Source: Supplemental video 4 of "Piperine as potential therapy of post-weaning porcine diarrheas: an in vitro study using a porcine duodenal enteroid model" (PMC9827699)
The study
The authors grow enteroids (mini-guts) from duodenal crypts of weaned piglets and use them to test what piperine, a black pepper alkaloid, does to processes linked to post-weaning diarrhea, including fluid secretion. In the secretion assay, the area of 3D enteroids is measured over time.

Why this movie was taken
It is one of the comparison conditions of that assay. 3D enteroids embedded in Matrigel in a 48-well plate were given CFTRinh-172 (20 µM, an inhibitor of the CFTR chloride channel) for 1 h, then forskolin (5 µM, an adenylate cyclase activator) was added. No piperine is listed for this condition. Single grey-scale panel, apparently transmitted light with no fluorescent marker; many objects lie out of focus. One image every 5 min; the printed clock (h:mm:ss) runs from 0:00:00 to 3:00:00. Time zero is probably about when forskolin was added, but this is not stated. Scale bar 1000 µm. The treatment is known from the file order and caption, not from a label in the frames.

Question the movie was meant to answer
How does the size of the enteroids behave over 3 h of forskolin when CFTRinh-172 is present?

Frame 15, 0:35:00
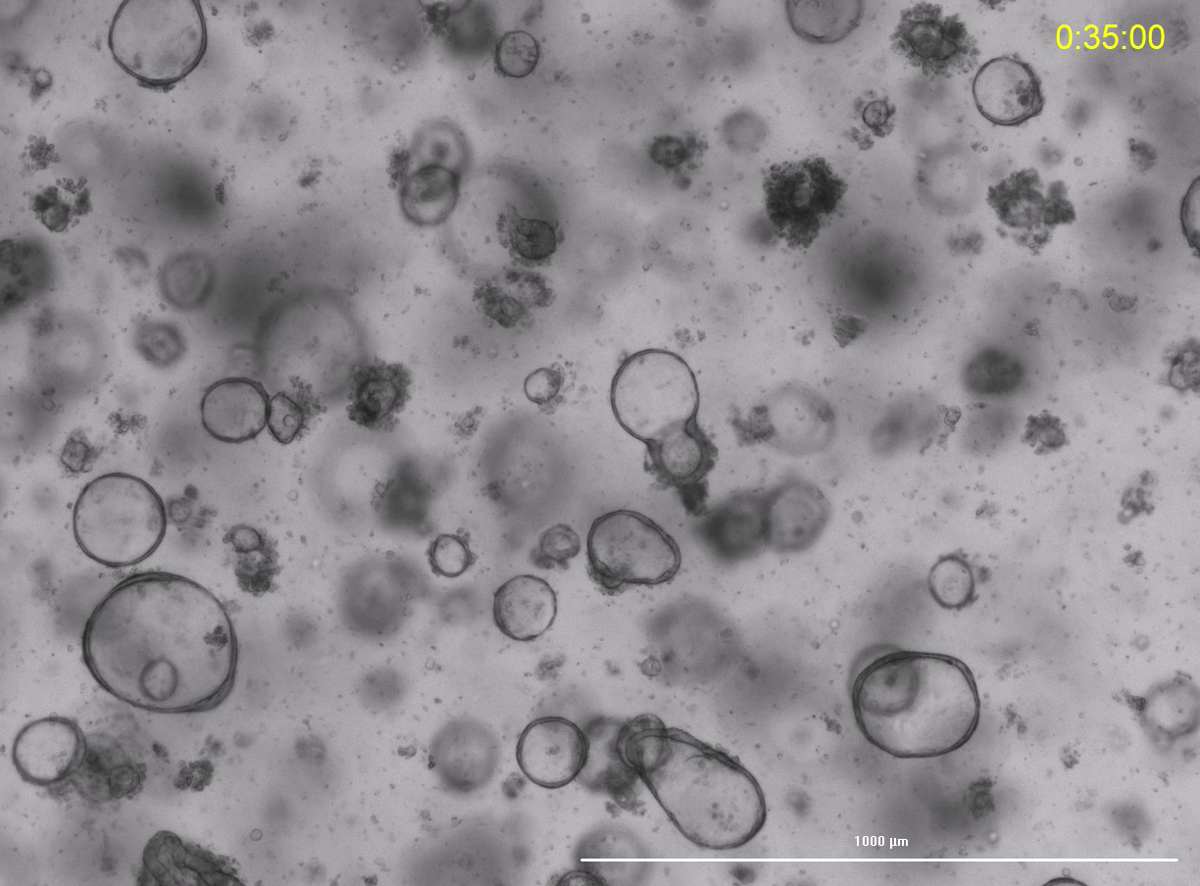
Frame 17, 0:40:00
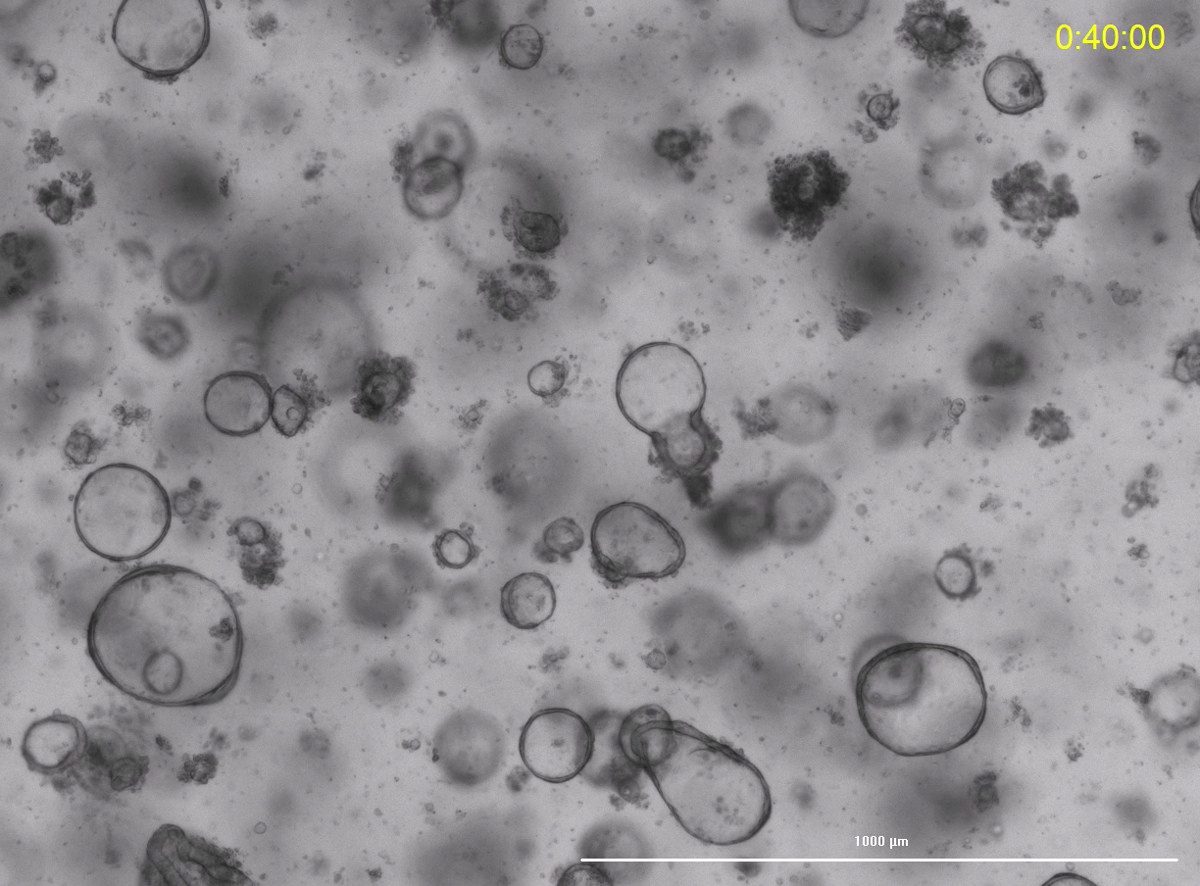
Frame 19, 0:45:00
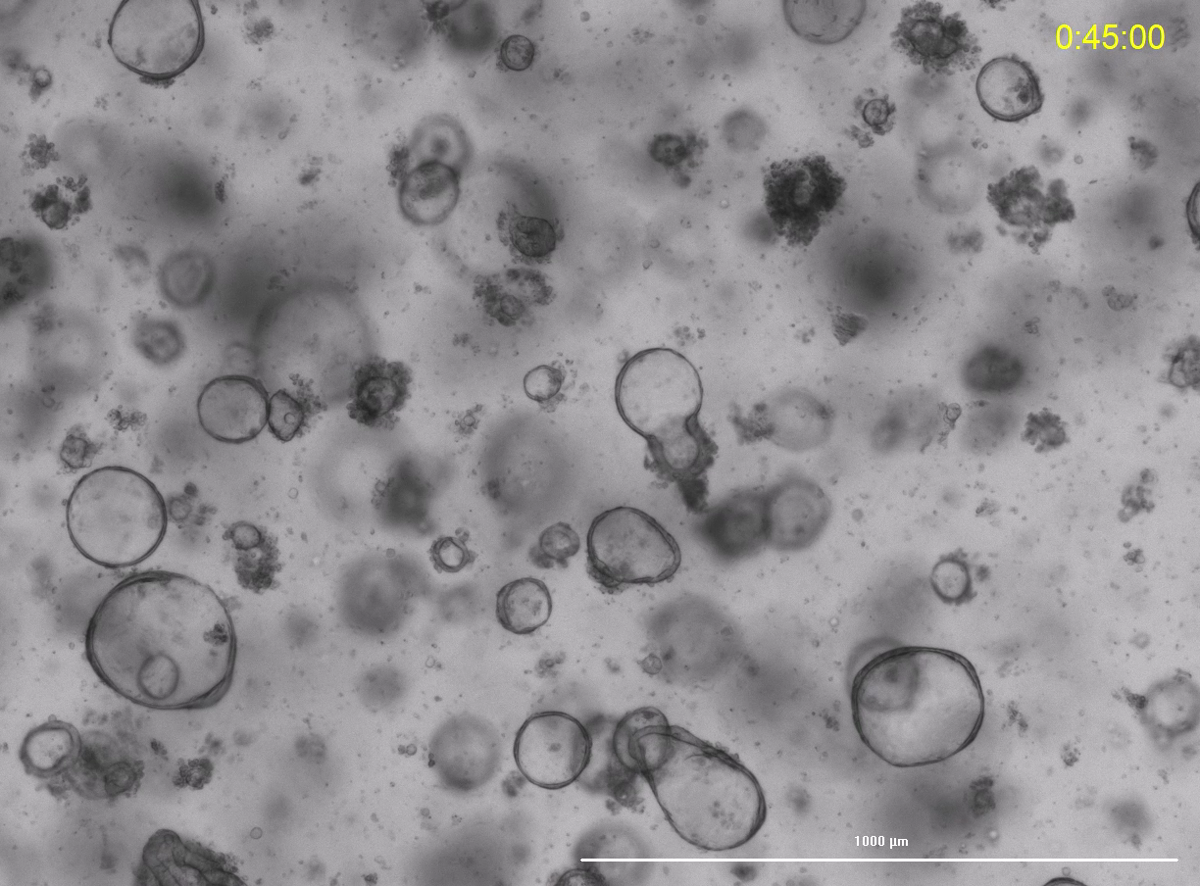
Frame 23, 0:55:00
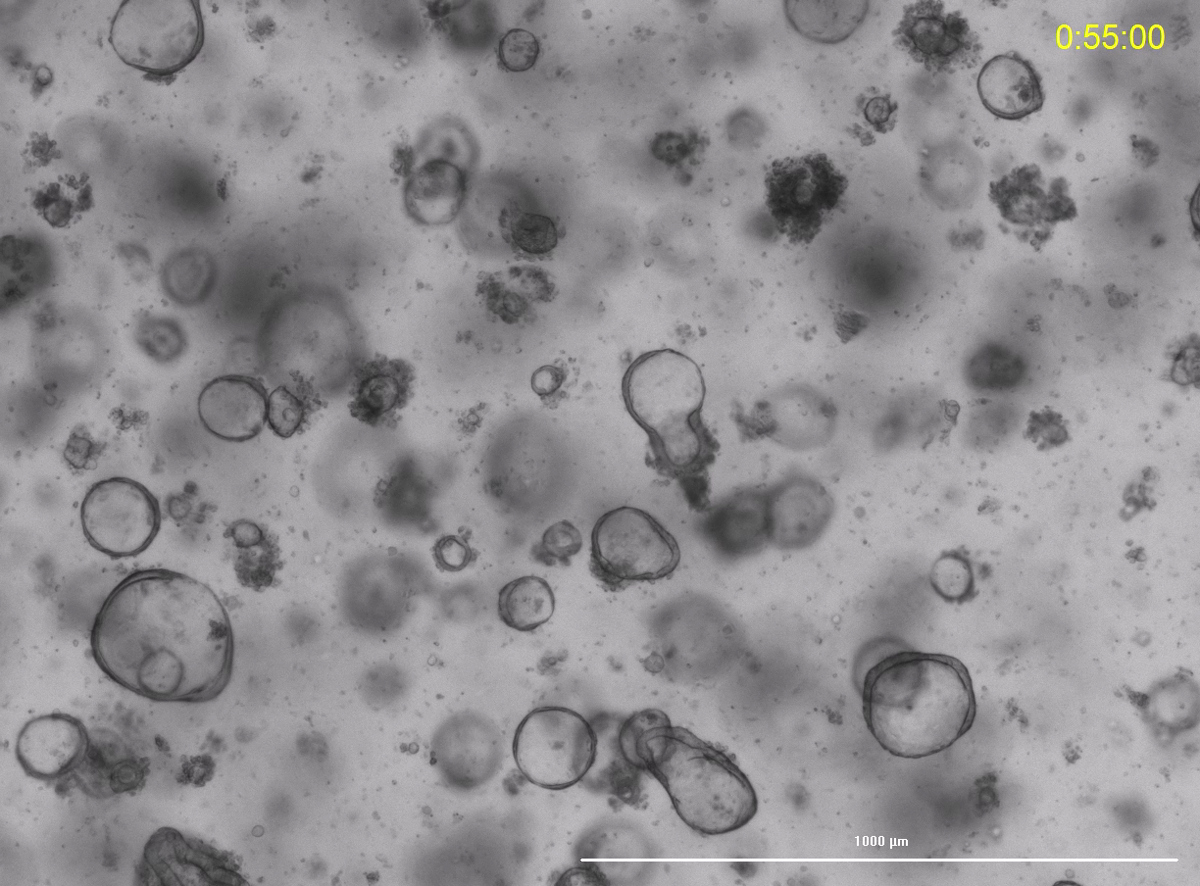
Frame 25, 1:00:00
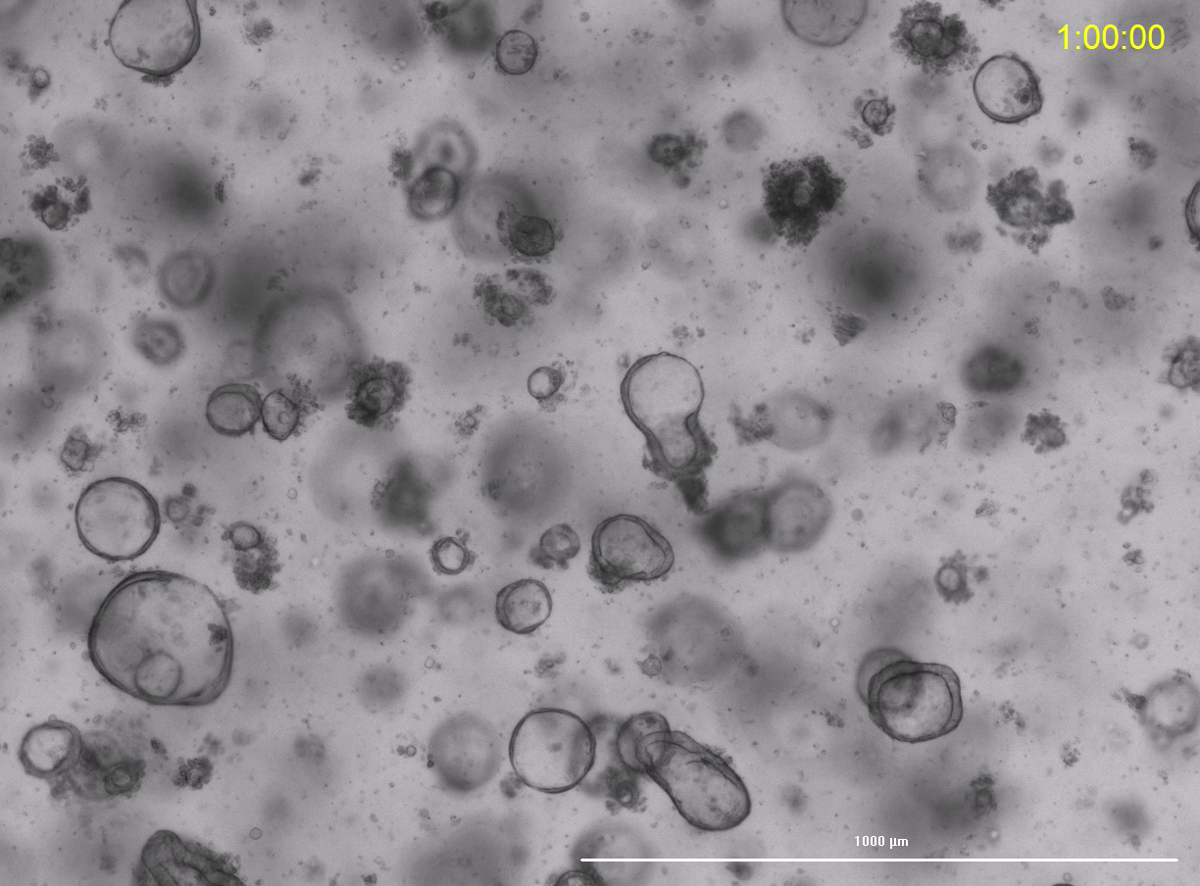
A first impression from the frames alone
Relaxation-oscillator behaviour: slow filling, loss within one 5-min step, refilling, out of phase between sacs. Seen: several sacs repeatedly gain area over 10 min or more, then often lose 20-35% in one interval while the wall thickens; neighbours are at other phases. Inference: secretion against a tension-gated leak (junction opening or a small tear) that reseals. Active contraction or bursts of absorption are alternatives. A mean-area assay would turn this into a plateau and understate secretion. Forskolin-only sacs cycle too, so the inhibitor is not the cause.

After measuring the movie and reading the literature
Swollen mini-guts repeatedly deflate and refill
Piglet mini-guts driven to secrete fluid do not simply swell and stop: most fill over tens of minutes, lose roughly a quarter of their outline area within about five to ten minutes, and refill, each on its own schedule.

When forskolin makes intestinal epithelium secrete, a closed mini-gut swells. The movie was meant to show how far. It shows that swelling does not simply level off. Traced sacs roughly double in mean area by 30 min, then lose about a quarter of their outline and fill again, repeatedly.

Across the three strongly swelling movies, 28 of 31 sacs had at least two losses of over 12% after 40 min: 9 of 9 here, 10 of 10 with forskolin alone, 9 of 12 with DIDS. In this movie there were 24 one-step losses above 15% against 3 equal gains. Half of the 36 events finished in one 5-min interval; 15 took two. The wall thickens as the sac shrinks while its estimated volume changes little (seen directly), so the enclosed volume, not the tissue, is lost. Sacs are not synchronised. The same tracker found no loss of this size in 672 steps from 24 vehicle, STa and piperine sacs. This excludes drift or focus as the cause, and the forskolin-only movie excludes the inhibitor. The sacs were hand-picked, and control sacs never became as swollen, so pressure and drug signalling are not separated.

What is untested is how the fluid leaves. The best explanation is a transient opening that reseals, because loss is so much faster than filling. No outflow is seen, and active contraction is not excluded. Tracer imaging and myosin block cannot be run here. The one threshold test available came out against: drops do not begin at an unusually large size compared with shuffled steps in any of three movies, and refill size does not predict the next drop. Size is more bounded than in shuffled steps, which favours some feedback, though contour noise can contribute. So irregular cycling is confirmed; the first reader's 'relaxation oscillator' with a tension gate is not established.

The paper reports only area at 3 h (Figs 6 and 7) and the passages found on swelling mention no cycles. The behaviour is of a known kind: pancreas organoids inflate, suddenly collapse and re-expand (PMC7903752), and an inflation-collapse paper on intestinal organoids exists that I could not open. What is left is a new setting and a practical caution: a single late area may understate secretion in strongly secreting sacs. That consequence is inferred, not measured.

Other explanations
1) Active contraction squeezing fluid out: ~12%. For: fast, reversible. Against: fluid must still leave; absent in 24 weakly swollen sacs, which may have little lumen to squeeze. Untested.
2) Absorption bursts or secretion switching off: ~5%. Against: 25-39% area loss (about 35-50% of sphere volume) in 5-10 min, faster than filling. Flux was not measured; the first reader's refuting test (smooth shrinkage with tracer retained) cannot be run.
3) Imaging or tracking artefact: <3%. Against: vehicle sacs have median step 0.7% vs 7.4%; no large drops in 672 control steps; wall thickening visible by eye.
4) Well-wide disturbance: <3%; no synchrony (p=0.98 main, 0.26 forskolin).
5) CFTRinh-172 effect: <2%; forskolin alone has 30 drops to 3 rises in 10 sacs.
6) Cell division or extrusion opening junctions, without pressure: ~5%; no marker, untested.

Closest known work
Nearest opened: PMC7903752 (Hof et al., BMC Biol 2021). Pancreas and cholangiocarcinoma organoids show 'size oscillation': inflate, suddenly collapse, expand again; modelled as osmotic influx, rupture at critical stretch, outflow and deflation. Same: fill, sudden loss, refill, and the proposed mechanism. Differs: tissue, days-long growth, 30-min imaging. It cites a hydraulically gated oscillation model (Ruiz-Herrero), not opened.
PMC8419000 (Tallapragada et al., Cell Stem Cell 2021, 'Inflation-collapse dynamics drive patterning and morphogenesis in intestinal organoids'): not openable; seen only as a reference in PMC11999871. By title the same behaviour in intestinal organoids; details unchecked, so it may cover more than I credit.
PMC11999871 (opened): lumen volume and crypt shape; no repeated collapse in passages read.
PMC10937908 (opened): forskolin swelling; word search found no collapse.
PMC8235647 (abstract only): pig enteroids respond to enterotoxins.
Left as new: only the setting, i.e. pig duodenal enteroids, acute forskolin, ~30-min spacing, and the measured presence in swelling and absence in weakly swelling conditions.

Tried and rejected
Fixed size threshold: no support in 3/3 movies (p=0.62, 0.54, 0.39). Regular period: no support in main (p=0.31) and DIDS (p=0.22); forskolin p=0.042, not surviving correction for three tests. Synchrony: none. Refill gain predicting next drop: no in both movies tested. CFTRinh-172 as cause: rejected. The flat mean (CV 6% vs 17% within sac) is about what averaging nine independent sacs gives, so it is no extra evidence. Literature searches for collapse in forskolin assays found no direct report; titles and abstracts only, so weak.

